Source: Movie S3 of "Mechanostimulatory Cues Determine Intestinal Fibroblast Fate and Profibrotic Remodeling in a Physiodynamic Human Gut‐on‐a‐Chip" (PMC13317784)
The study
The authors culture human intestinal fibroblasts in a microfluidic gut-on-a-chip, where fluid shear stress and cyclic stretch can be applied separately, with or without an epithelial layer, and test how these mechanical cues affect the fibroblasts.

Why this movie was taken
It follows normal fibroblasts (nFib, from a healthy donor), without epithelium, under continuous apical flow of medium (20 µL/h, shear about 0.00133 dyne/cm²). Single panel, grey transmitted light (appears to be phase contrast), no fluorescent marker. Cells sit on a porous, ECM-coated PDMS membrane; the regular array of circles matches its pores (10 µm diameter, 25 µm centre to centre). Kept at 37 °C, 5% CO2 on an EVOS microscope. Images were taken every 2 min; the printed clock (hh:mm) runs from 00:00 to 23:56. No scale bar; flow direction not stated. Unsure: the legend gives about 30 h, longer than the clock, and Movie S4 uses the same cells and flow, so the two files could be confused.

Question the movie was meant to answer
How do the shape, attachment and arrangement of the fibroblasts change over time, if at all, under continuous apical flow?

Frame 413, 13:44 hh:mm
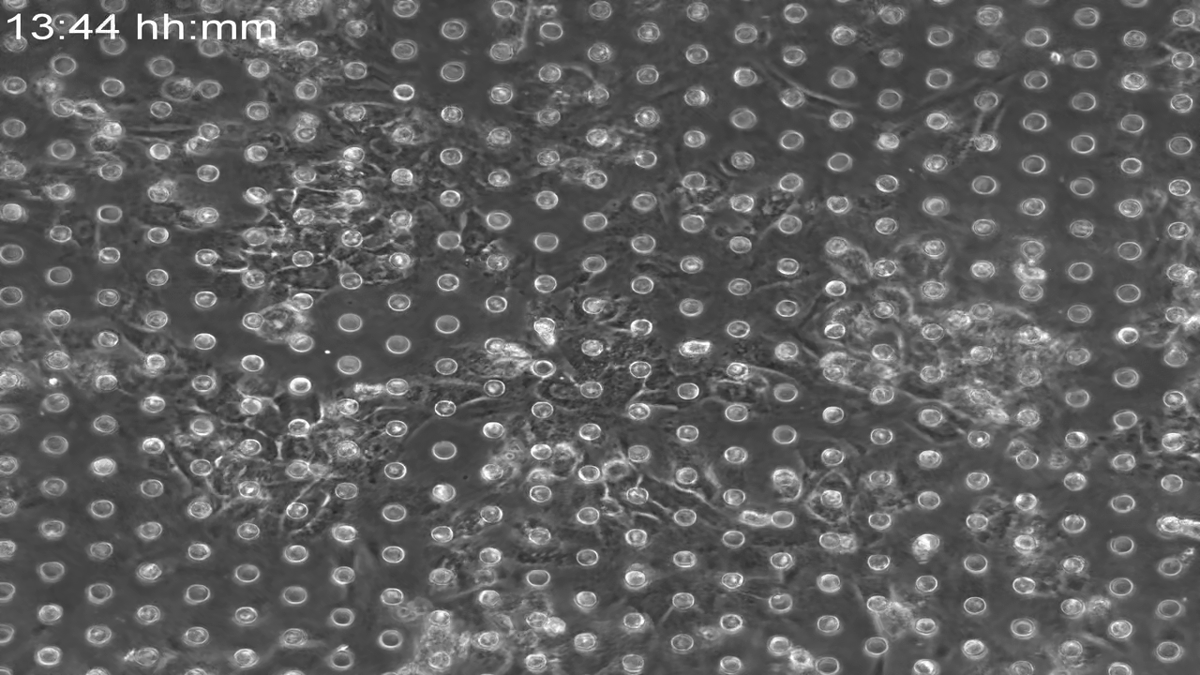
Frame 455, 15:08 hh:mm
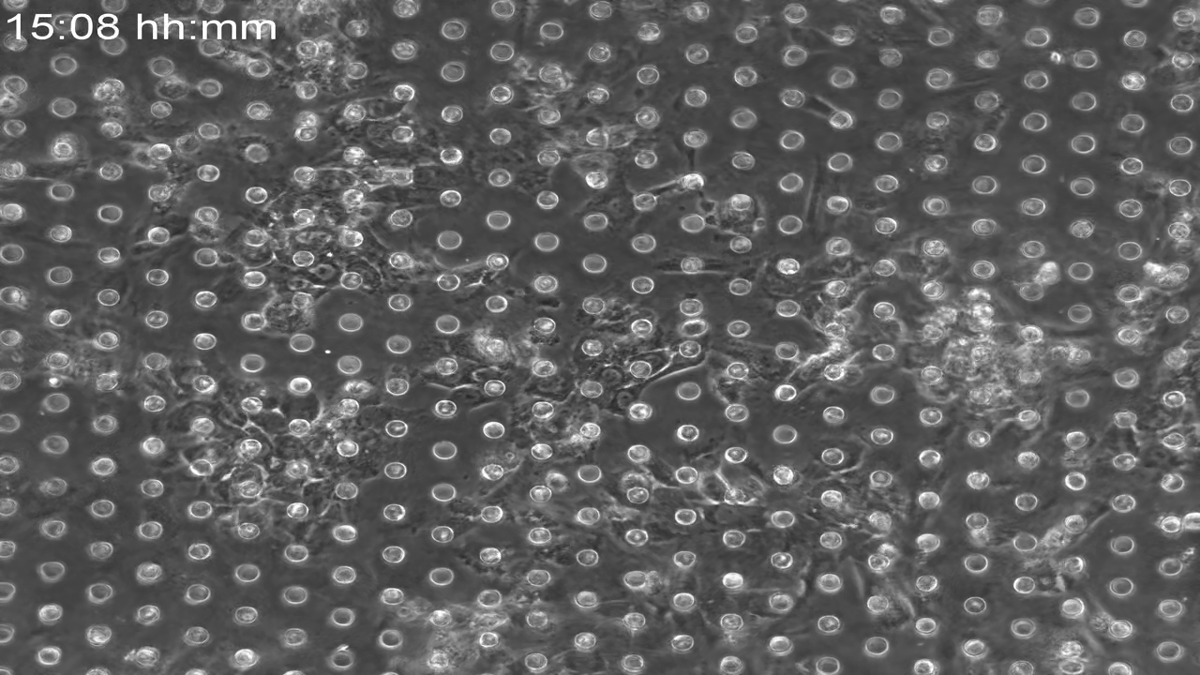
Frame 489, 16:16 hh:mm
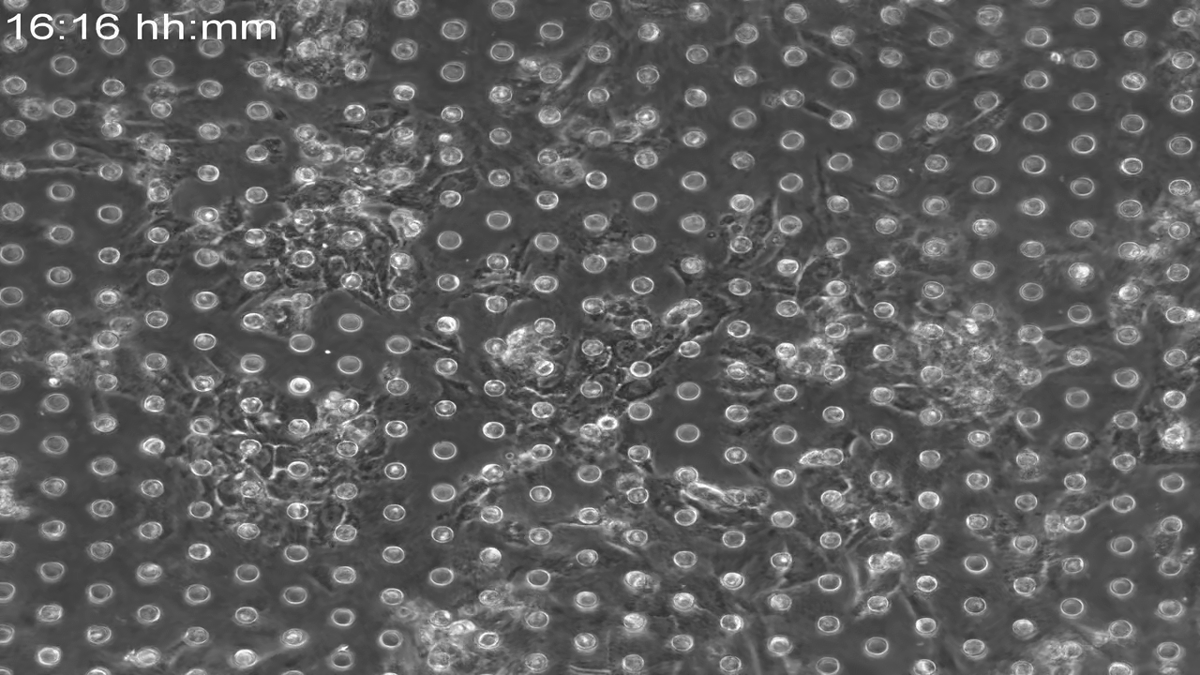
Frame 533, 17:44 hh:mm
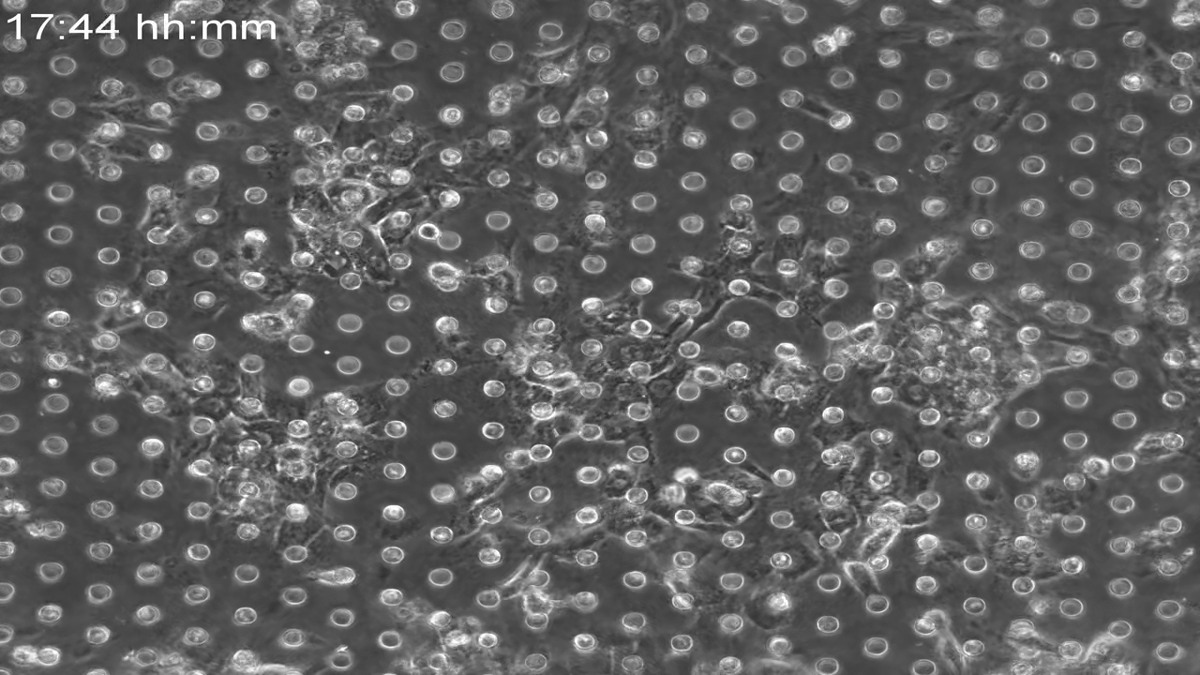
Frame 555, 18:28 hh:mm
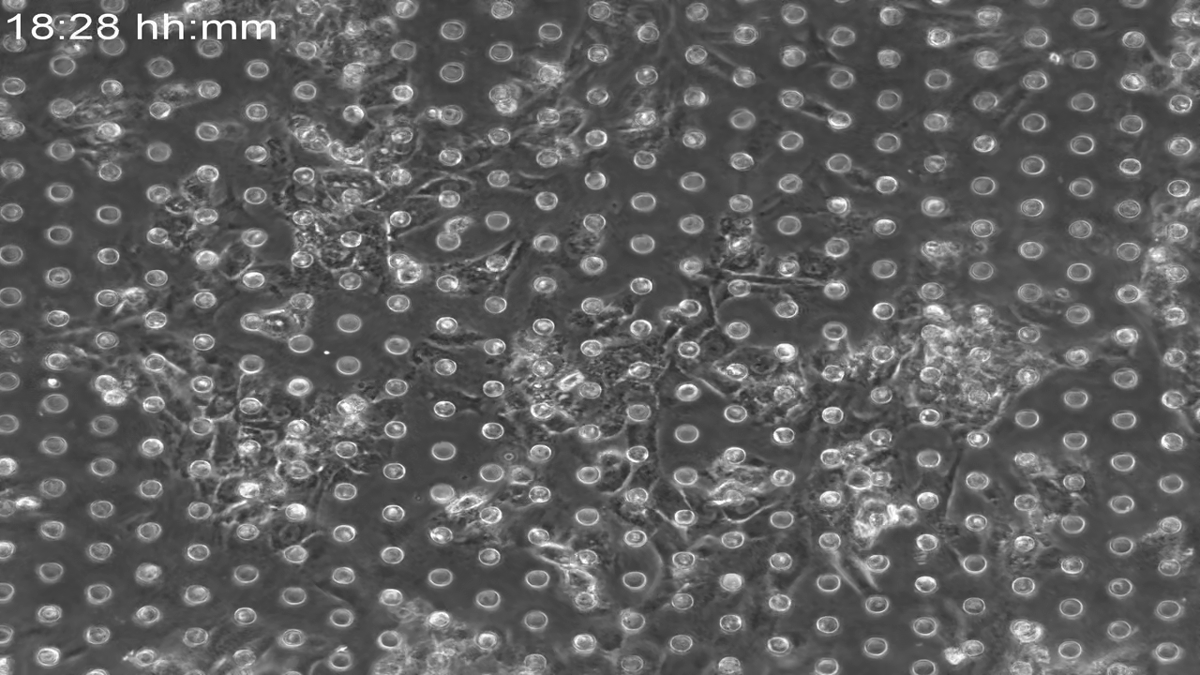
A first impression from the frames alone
Fibroblasts may align along several axes of the pore lattice, which a single-axis order score would miss. Frames show taut cells in a few recurring directions: near-vertical strands running along pore columns (about 20:16 to 23:40), parallel diagonal spindles in the network, and pore-to-pore links elsewhere. The notes use a low field-wide orientation order (at most 0.08) as evidence against alignment. A score built for one axis averages to near zero if cells are split among the equivalent axes of a staggered lattice. Contact guidance by topography and adhesive edges is well known in fibroblasts. My inference is that the membrane pattern, not flow, may set local orientation, so 'no alignment' could really mean 'alignment to several axes'.

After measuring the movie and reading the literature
Pore lattice does not set overall cell direction
A few fibroblasts stretch along pore columns for some hours, but across the two films scored, line directions show no preference for the three pore-row axes, so the low alignment score is not hiding strong multi-axis alignment; at most there is a slight, unproven excess of cells bridging neighbouring pores.

Fibroblasts on a perforated membrane could be steered by the holes. Because the holes form a hexagonal lattice, cells could follow three row directions at once, and a one-axis score would cancel out. The first reader suggested that this hides real alignment. The decisive controls, a non-porous membrane and a static culture, are not available as movies, so what causes any orientation is untested.

The geometry is right. The movie is stretched sideways; compressing the width to 75% gives a regular hexagonal lattice with rows at 29, 89 and 149 degrees. Two of the three named structures lie on a row, both on the same one, the pore columns. Strands at right-centre are vertical from about 20:12 to 23:28 (88-103 degrees, local order up to 0.43) and lose order by the last frame; a taut process spans pores of one column. The diagonal spindles turn from 24 to about 60 degrees and end at 52, staying on no row.

The population claim fails in both movies scored. With pores masked, six-fold order relative to the lattice averages 0.000 by image gradients over ten frames of Movie S3, and -0.009 +/- 0.010 or 0.003 +/- 0.014 by a line detector; Movie S4 gives 0.000 and -0.008 +/- 0.015. The detector returned 0.12 to 0.23 when 30% of artificial lines were placed on the axes. Sparse lines in S4 even lean slightly between rows, to -0.069 +/- 0.031. For sparse strong lines in S3 the limit is looser than for the whole field.

One small effect remains. In the gap between neighbouring pores, coherent structures point along the pore-to-pore line slightly more than along the other rows: 0.015 +/- 0.007 in S3 and 0.025 +/- 0.008 in S4, against -0.002 +/- 0.005 for random lines. Removing the strands does not change it, and low-signal gaps are biased the other way. But only three of six movie thirds reach two standard deviations, axes disagree, stricter thresholds weaken S3, and an energy-weighted version shows nothing clear there. I treat it as unproven.

The paper uses the movie for shrinkage and plots orientation without reference to pores in the parts I saw. Bridging on a hexagonal array is known in osteoblasts on fine pillars (PMC6955749), and round posts in a hexagonal lattice give no preferred stress-fibre direction (PMC4348627).

In these two movies, the low alignment score is not hiding strong multi-axis order. The finding is ordinary and I score it low.

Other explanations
1. Strong alignment split among three pore-row axes, as proposed. For: 2 of 3 named structures on a row. Against: both on the same row, and c6 about zero in 2 of 2 movies. About 3%.
2. Weak local pore-to-pore bridging. For: gap excess in 2 of 2 movies, above isotropic null, not driven by the strands; residual halo in low-signal gaps is biased the opposite way. Against: S3 only about 2 SD and falls to 1.4 SD with stricter thresholds (0.0124+/-0.0091, 0.0130+/-0.0093); S3 middle third about zero; only 3 of 6 movie thirds reach 2 SD; S4 column axis mostly negative; S4 low-coherence set also 0.017+/-0.006; energy-weighted version near zero in S3 with flipped-image nulls of equal size; several variants tried. About 25% real.
3. Flow sets direction. Two-fold order is low in S3 (line c2 about 0.04), up to 0.13 in S4 sparse lines; flow direction in the movie not stated, so not testable.
4. Pore-picking by eye: links ending on bright pores are easy to notice. Likely contributes (inference).

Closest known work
Nearest: PMC6955749 (opened, passages): osteoblasts on hexagonally arranged pillars (0.6 um wide, 3.6-4 um spacing); projections and stress fibres follow pillar directions while whole cells look haphazard. Same: hexagonal pattern, bridging between neighbours. Differs: pillars not holes, scale, cell type, no flow. Left as new: only a possible very weak version at 10 um holes, not established.
PMC4348627 (opened, passages): vascular-derived cells on circular posts in a hexagonal lattice show no preferred stress-fibre orientation. Same: a hexagonal lattice of round features does not orient cells. Differs: posts, no six-fold score.
PMC4084502 (opened, passages): epithelial cells on pits and pillars respond to corners; no lattice-axis analysis seen in the passages.
PMC7357833 (abstract only): contact guidance by lines as gap avoidance.

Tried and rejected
- Raw line-angle histograms: mask and sampling gave scatter of roughly 20-30% per 10 deg bin, so not used alone.
- Gap test weighted by gradient energy: 0.002 to 0.016 (+/-0.006-0.009) in S3 at the 15/12 px setting, flipped-image nulls 0.008-0.015, so no clear signal there; S4 0.009-0.023.
- Gap test with a lens-shaped aperture: late S3 0.199+/-0.014 within 15 deg against 0.170 isotropic; mask-shape bias possible, replaced by a circular aperture. The small planted null of a check gave -0.012.
- Persistence over 1 h of pore-aligned gaps: 0.22 against 0.16 late in S3, reversed in late S4 (0.12 against 0.15-0.18).
- Movie S2: only its lattice was measured.

